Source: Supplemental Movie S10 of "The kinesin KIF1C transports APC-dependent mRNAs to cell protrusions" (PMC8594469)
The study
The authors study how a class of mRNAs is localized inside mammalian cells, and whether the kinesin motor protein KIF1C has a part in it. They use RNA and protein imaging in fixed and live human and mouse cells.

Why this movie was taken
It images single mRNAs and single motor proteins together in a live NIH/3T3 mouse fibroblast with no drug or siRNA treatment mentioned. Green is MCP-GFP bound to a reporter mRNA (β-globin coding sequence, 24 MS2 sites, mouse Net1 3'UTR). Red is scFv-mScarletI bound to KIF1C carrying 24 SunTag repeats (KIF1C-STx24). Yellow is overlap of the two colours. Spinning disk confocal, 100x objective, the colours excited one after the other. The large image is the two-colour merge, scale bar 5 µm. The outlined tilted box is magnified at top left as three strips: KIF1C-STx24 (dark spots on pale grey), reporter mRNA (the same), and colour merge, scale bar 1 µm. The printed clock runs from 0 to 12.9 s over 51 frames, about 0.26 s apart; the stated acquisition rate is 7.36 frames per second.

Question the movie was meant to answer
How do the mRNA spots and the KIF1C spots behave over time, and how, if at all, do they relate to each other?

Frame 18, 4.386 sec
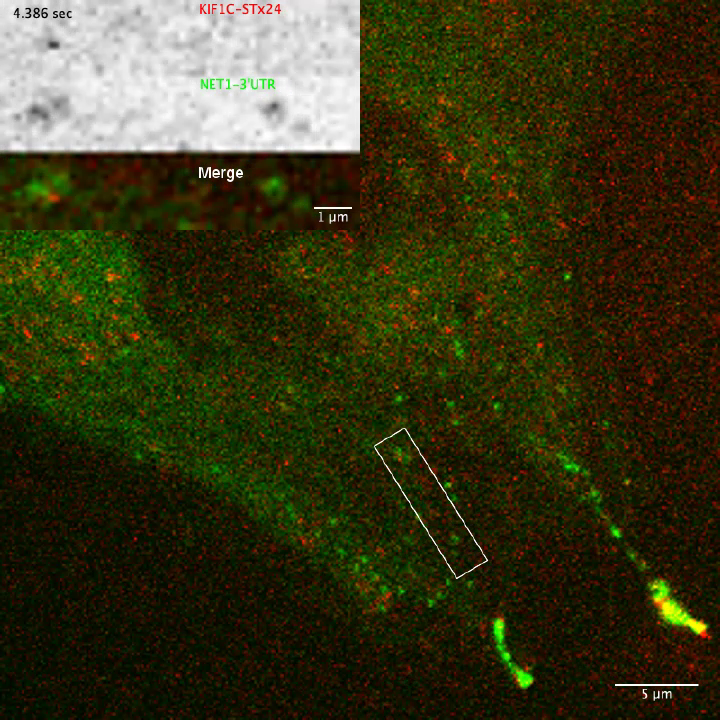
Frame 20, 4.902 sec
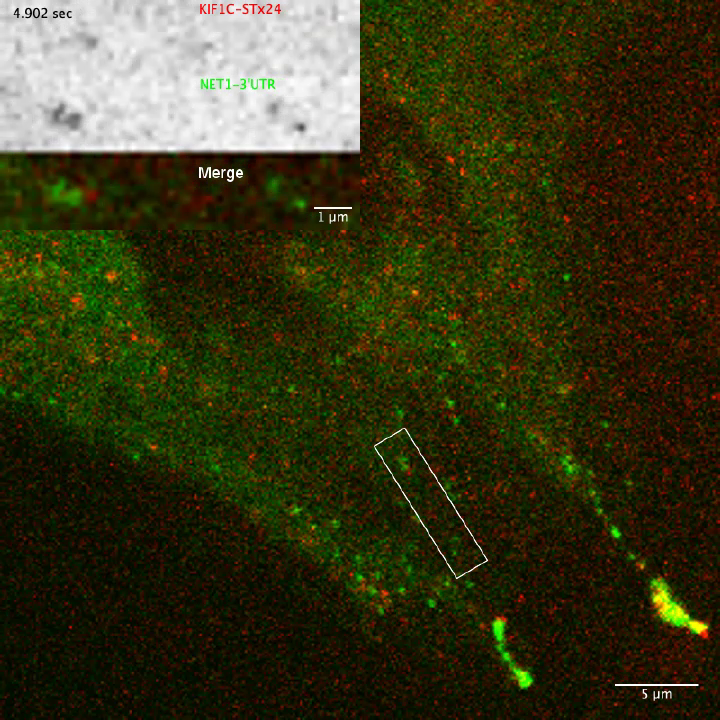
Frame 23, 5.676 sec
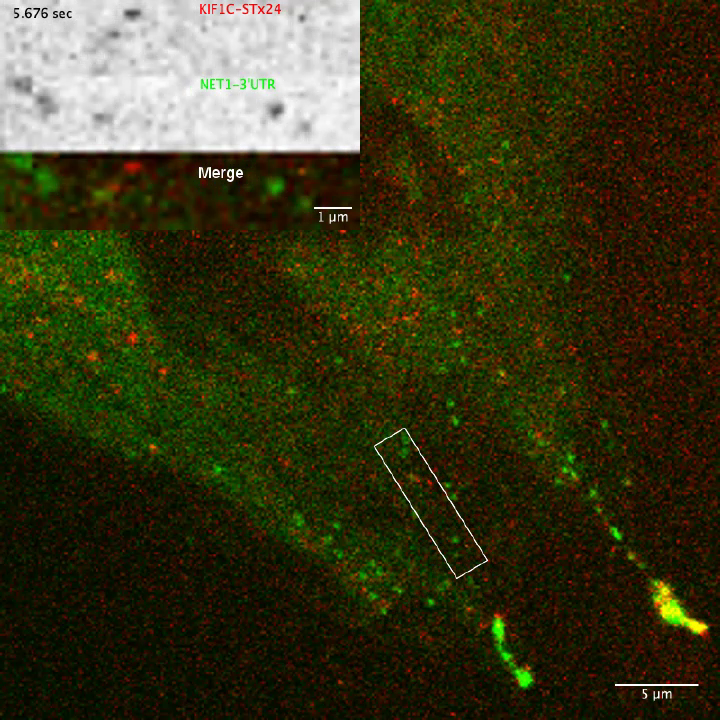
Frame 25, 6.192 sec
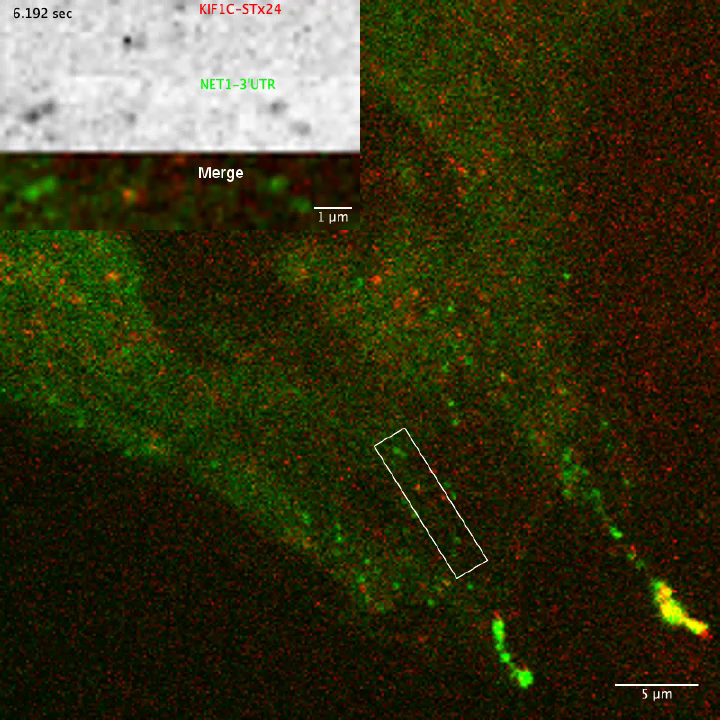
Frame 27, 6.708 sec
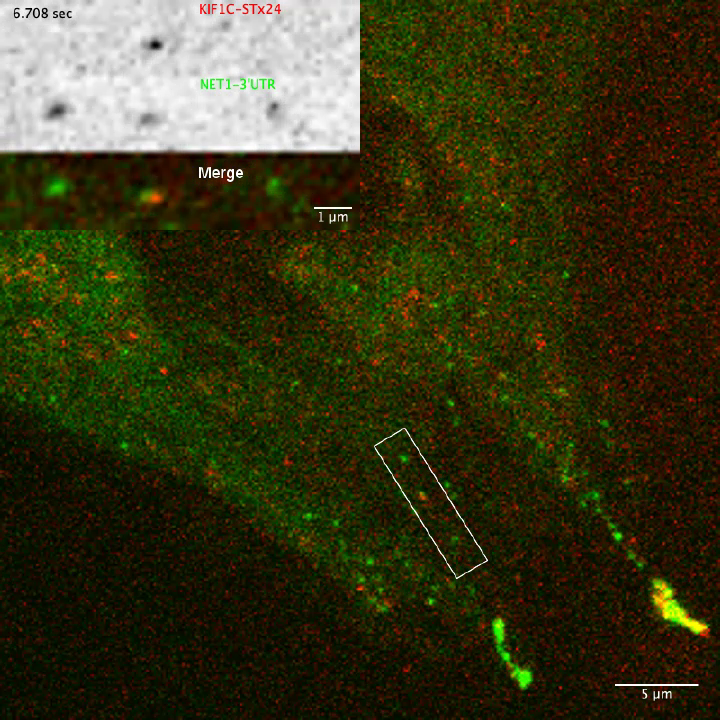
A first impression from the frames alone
One Net1-3'UTR mRNA and one KIF1C spot travel outward together for several micrometres and stay together through a pause. Seen: after lingering until about 4.4 s, one KIF1C spot and one mRNA move roughly 6 µm toward the periphery by about 10 s. Bursts reach about 1.5-2 µm/s, there is no clear reversal, and the two remain together after stopping. Nearby mRNAs hold position, which argues against bulk flow. Established: KIF1C is a plus-end kinesin. Inference: KIF1C is on the same transported particle and probably drives it. The movie does not show which motor supplies the force, and only one such pair makes a long run in the box.

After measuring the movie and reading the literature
One motor and one mRNA travel outward together
In this one fibroblast a tagged KIF1C motor and a Net1-tailed mRNA really do run about 6.7 µm outward together and stop together, an event the authors chose and plotted; a second mRNA in the same box runs nearly as far, and faster at first, with no detectable tagged motor.

A kinesin spot and an mRNA spot share one journey in this fibroblast. What this movie cannot show is which motor pulls: there is no two-colour test with KIF1C removed or motor-dead, and the event was selected by the authors. It is one pair in one cell.

The journey itself is real. Tagged KIF1C lingers, drifts slightly inward, and at about 4.4 s sets off toward the protrusion with an mRNA. They cover 6.7 µm by 11.1 s at a mean of 1 µm/s, with bursts near 1.5, then rest together. mRNA signal on the motor's path is 5.6 noise units against 1.4 in shifted controls, none close; shuffling frames also destroys the match. A search of the whole field for straight KIF1C runs returned this one and none in five shuffles. Its first sideways controls failed to separate, probably because they fell on the drawn box; controls in time and along the path do separate. Two resident mRNAs barely move, so the cell is not flowing. The motor's small lead disappears at rest, as sequential exposure predicts.

The first reader missed a second mRNA. It leaves the same site at about 7.7 s and runs 5.9 µm, at first at 2.6 µm/s, with no tagged KIF1C above background. So one of two long mRNA runs in the box carries visible motor, and nearby mRNAs do not all hold still. Untagged native KIF1C is the simplest explanation, because no knockdown is described; this is untested.

Support for KIF1C as driver comes from elsewhere. The other two-colour movie repeats the pairing, one event. The paper's Figure 4C shows fewer directed tracks after KIF1C siRNA but not KIF5B or KIF3A siRNA, and Figure 3 shows their loss with nocodazole. My count, one cell each, agrees: 22 runs with control siRNA, 4 with KIF1C siRNA. Runs are reduced, not abolished, which leaves room for residual KIF1C or another motor.

None of this is new. The title is the claim, the text cites this movie, and the supplement plots this event (printed as S6E, cited as S4E). That kymograph even contains the second run as a faint line absent from the KIF1C panel; I found no comment on it in the text read. The authors' 40 pairs average 2.6 µm/s with a minimum near 2, so this pair is slow for its class. Later papers cite the result as established. Interest is low.

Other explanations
1. Chance overlap or parallel tracks: against, no shifted control in a check and no shuffled null in a check reached the scores. About 2%.
2. Bleed-through: against, the second mRNA run has no red, and the pair separates by the colour-interval lag. Under 1%.
3. Flow or stage drift: against, resident mRNAs fixed within ~0.06 µm. Under 1%.
4. KIF1C is a passenger and another motor supplies the force: not excluded by this movie; the kinesin-specific siRNA result argues against KIF5B and KIF3A only. About 17%.
5. For the unpaired run: untagged endogenous KIF1C (tagged KIF1C is added to cells with their own gene; no knockdown is described) or a dim tag, about 80%; a different motor, about 15%; a linking error among several mRNAs at the start site, about 5%. None was tested.

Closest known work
Nearest: PMC8594469 (opened), the source paper: same event, same claim, plus 40 tracks and siRNA and nocodazole tests. What is left as new: only the unremarked second run without visible tagged KIF1C, n=1, already visible in the paper's own kymograph.
PMC12002053 (opened in passages): says KIF1C co-traffics with protrusion mRNAs, citing the source; about 5% of tracks long and directed, fewer after KIF1C or CNBP knockdown; differs in mRNA-only tracking and an identified adaptor.
PMC11294625 (opened in passages): KIF1C condensates and RAB13/NET1 mRNA at protrusions, lost in knockout; cites the source for direct transport.
PMC10111864 (opened in passages): KIF1C mRNA localization; cites the source.
PMC10256740 (not opened, abstract opening only): MBNL-RNA granules associate with Kif1bα and Kif1c.

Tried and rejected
Against or neutral results: an automatic search for straight mRNA runs found 2 (both in the box), but time-shuffled frames gave 1,0,0,0,0,3; with other settings 0 or 1 run against shuffles of 0 or up to 2. That search cannot give a frequency of mRNA runs. S9 gave no mRNA run by the same search. The first field controls for the KIF1C run did not separate, because sideways shifts landed on bright signal, probably the box outline. Counting warm overlay pixels in S5/S6 failed to detect visible tracks. Early S9 samples had an indexing error leaving 0 or 3 frames, replaced by a check. Checks ended in errors. Frames: no repeats in S10; S9 shows every frame twice, so its real interval is also 0.258 s. 7.36 fps fits two exposures per colour pair, roughly.

